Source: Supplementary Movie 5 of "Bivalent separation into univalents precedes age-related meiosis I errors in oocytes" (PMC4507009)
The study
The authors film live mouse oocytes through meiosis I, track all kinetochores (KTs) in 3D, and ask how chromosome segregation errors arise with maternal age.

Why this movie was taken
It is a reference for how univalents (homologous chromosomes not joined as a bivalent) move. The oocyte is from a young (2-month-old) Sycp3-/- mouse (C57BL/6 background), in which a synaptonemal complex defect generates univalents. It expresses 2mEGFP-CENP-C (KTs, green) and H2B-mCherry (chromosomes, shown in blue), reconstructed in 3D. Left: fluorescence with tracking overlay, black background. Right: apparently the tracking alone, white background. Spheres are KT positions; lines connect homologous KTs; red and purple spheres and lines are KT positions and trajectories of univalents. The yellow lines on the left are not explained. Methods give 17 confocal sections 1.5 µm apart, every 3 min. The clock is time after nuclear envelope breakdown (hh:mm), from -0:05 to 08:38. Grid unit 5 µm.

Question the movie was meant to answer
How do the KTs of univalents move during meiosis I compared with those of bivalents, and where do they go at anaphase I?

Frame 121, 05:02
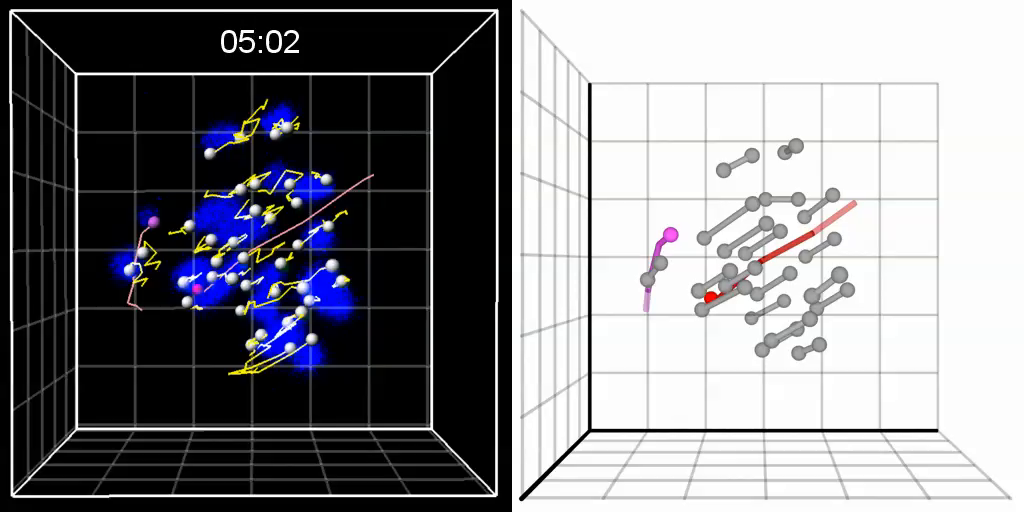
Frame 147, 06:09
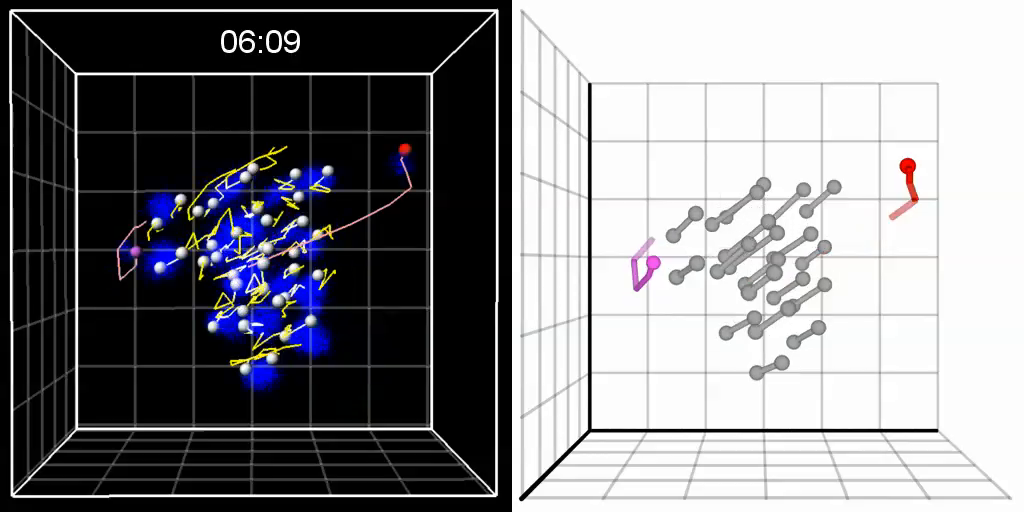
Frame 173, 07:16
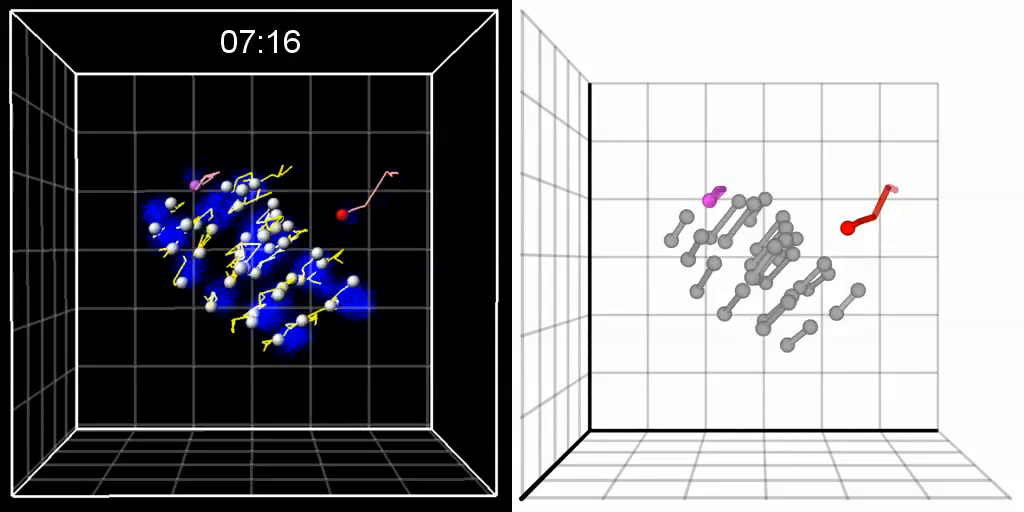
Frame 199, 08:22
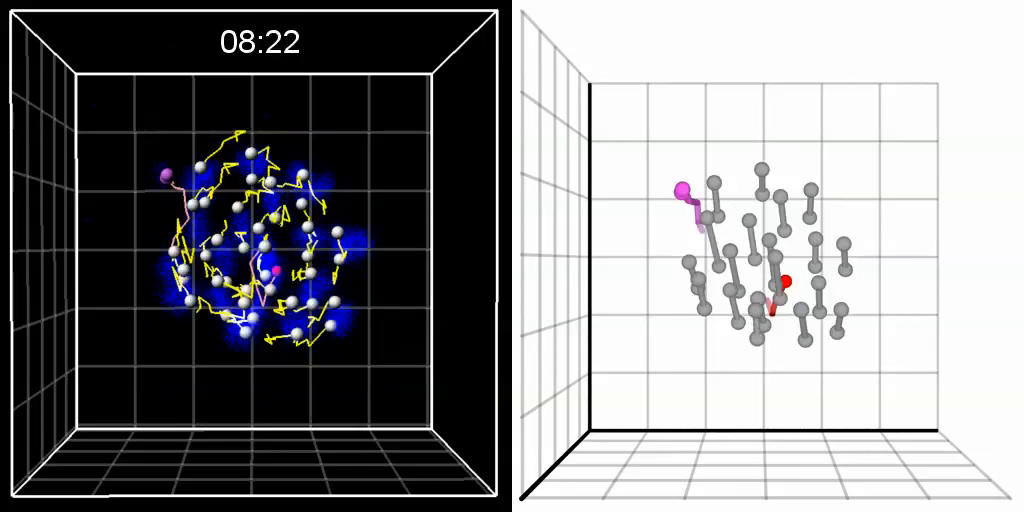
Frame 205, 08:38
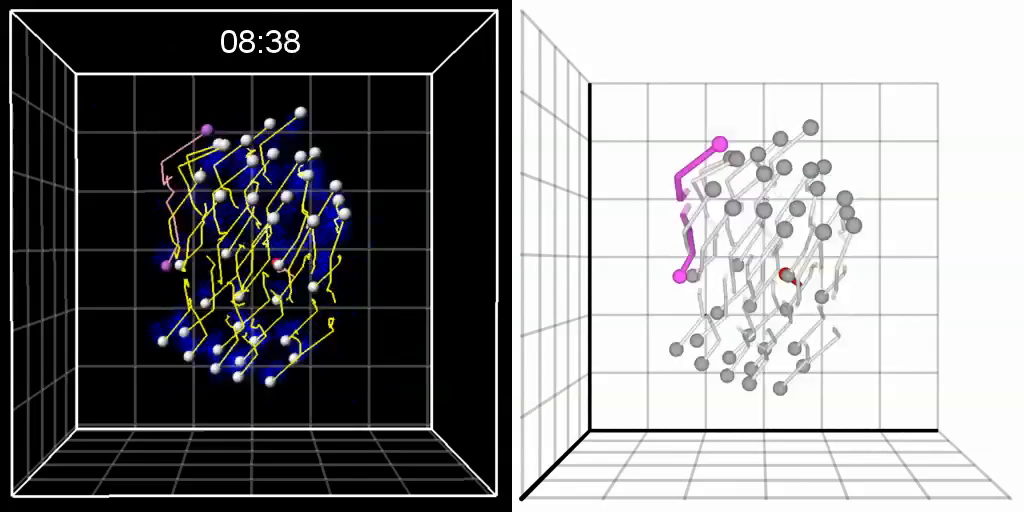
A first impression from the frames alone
Anaphase follows within about 20-25 min of what looks like the first time both univalents are at the aligned plate together. Frames: after the bivalents share an axis, at least one univalent is off the plate in the sampled frames. At 05:38-05:51 one is inside the plate while its homologue is at the left end. At 06:37 and 06:52 they swap, and at 07:36 both are outside. At 08:07 both lie at or within the plate, and bivalent links lengthen at about 08:27. Established: the spindle checkpoint in mouse oocytes is thought to tolerate a few misattached chromosomes. Inference: anaphase could have waited until both univalents made plate-level attachments. Alternatively, a rise in late-meiotic kinetochore-microtubule stability or APC/C activation could first quieten the univalents and then trigger anaphase. One event cannot exclude coincidence.

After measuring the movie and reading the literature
Joint plate arrival not needed before anaphase
In this one egg cell the two unpaired chromosomes crossed the middle of the spindle together shortly before division, but they had done so earlier without division following, and when the cell divided both had moved away again.

The first reader saw, in sampled stills of one Sycp3-/- oocyte, both univalents at the plate at 08:07 and anaphase some 20-25 minutes later, and asked whether the cell had waited for both. Cause cannot be tested here: there is no checkpoint or cyclin B reporter and no second oocyte of this genotype.

The coincidence is in the pixels. In projection both univalents lie within 4 µm of the equator from 08:02 to 08:15, and bivalents part by 08:27-08:32. Two parts of the claim fail.

It is not the first meeting. Metaphase contains four joint visits, and three were not followed by anaphase; one lasted as long as the last. The total joint time, 13 frames, is what independent motion gives (median 14, range 10-19 in shifted tracks). Against this, the last visit is the closest in 2D, and only it passes a 2.5 µm limit. The shift test has little power to judge timing. In the authors' 3D trace the last crossing is not especially tight.

Nor do the univalents stay. Purple moves to about 6-7 µm. Red looks central, but its sphere is smaller and hidden behind bivalents, so it lies deep; a depth tilt of the spindle is only weakly supported. Supplementary Fig 4b, the authors' 3D plot of this oocyte, puts red about 10 µm and purple about 7 µm on opposite sides of the equator when anaphase starts. The set then underwent unbalanced predivision.

Ten aged oocytes in Supplementary Fig 3, a different background, are mixed. In four (b, g, h, i) an outlying univalent comes to the equator late, which fits the reader's idea. In three (d, e, f) both wait there for about 1.5-2.5 hours. In two (a, j) at least one is more than 10 µm out just before anaphase, and in c both lie about 5 µm to one side (by eye). Joint arrival is therefore not required in those two, nor is it the state of this oocyte at anaphase. A late general steadying of attachments could produce the four, and the paper's Supplementary Fig 6 already shows predividing univalents near the equator.

Best explanation: a brief crossing of two independent oscillators, caught in stills and prolonged by projection. It agrees with the weak checkpoint response to a few achiasmate chromosomes stated in PMC3898714. Seen: the crossings and the positions at anaphase. Untested: cause. Nothing new is left beyond a trace already published.

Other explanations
(1) Anaphase waited for joint plate-level attachment: about 4%. FOR: interval of 20-25 min here; in 4 of 10 aged traces (Supp Fig 3b, g, h, i) a univalent that was far out comes to the equator shortly before or at anaphase. AGAINST: 3 of 4 crossings here without anaphase; both off the equator at onset here; in 2 of 10 aged traces (a, j) at least one univalent is more than 10 µm out just before anaphase; in 3 of 10 (d, e, f) both sit near the equator for about 1.5-2.5 h first; in c both lie about 5 µm to one side (by eye).
(2) A late change steadies attachments and precedes anaphase: about 30%, compatible with the best explanation. FOR: those 4 traces, Supp Fig 6, and purple's sister kinetochores parting along the axis from 198-201. AGAINST: here the univalents steady off the equator. Untested.
(3) Tracking error: under 5%; the paper shows the raw images.

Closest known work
PMC4507009 (source, opened): same oocyte and same distance plot; does not test anaphase timing. PMC3898714 (opened at passages), nearest other paper: states that a few achiasmate or misaligned chromosomes evoke a weak checkpoint response in mouse oocytes, while over 90% of its Mlh1-/- oocytes (up to 40 univalents) arrest. Same: few unaligned univalents are compatible with anaphase. Different: no tracking of one univalent pair against anaphase time in the passages read. PMC3220673 and PMC6416240 (openings only): checkpoint strength with a single bivalent, and early cyclin B1 loss. Left as new: nothing beyond a re-reading of a published trace.

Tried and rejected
Automatic head detection picked trails in occluded frames and was corrected by hand. Pooled upper/lower sphere sizes were unclear, so ends were paired per bivalent: weak. Circular-shift test of timing: no power at 4 µm. Movie 4 automatic tracking failed; that movie is judged by eye. Published traces were read by eye, not digitised. My earlier statement that other oocytes simply show no link was too strong: 4 of 10 aged traces show late approach.

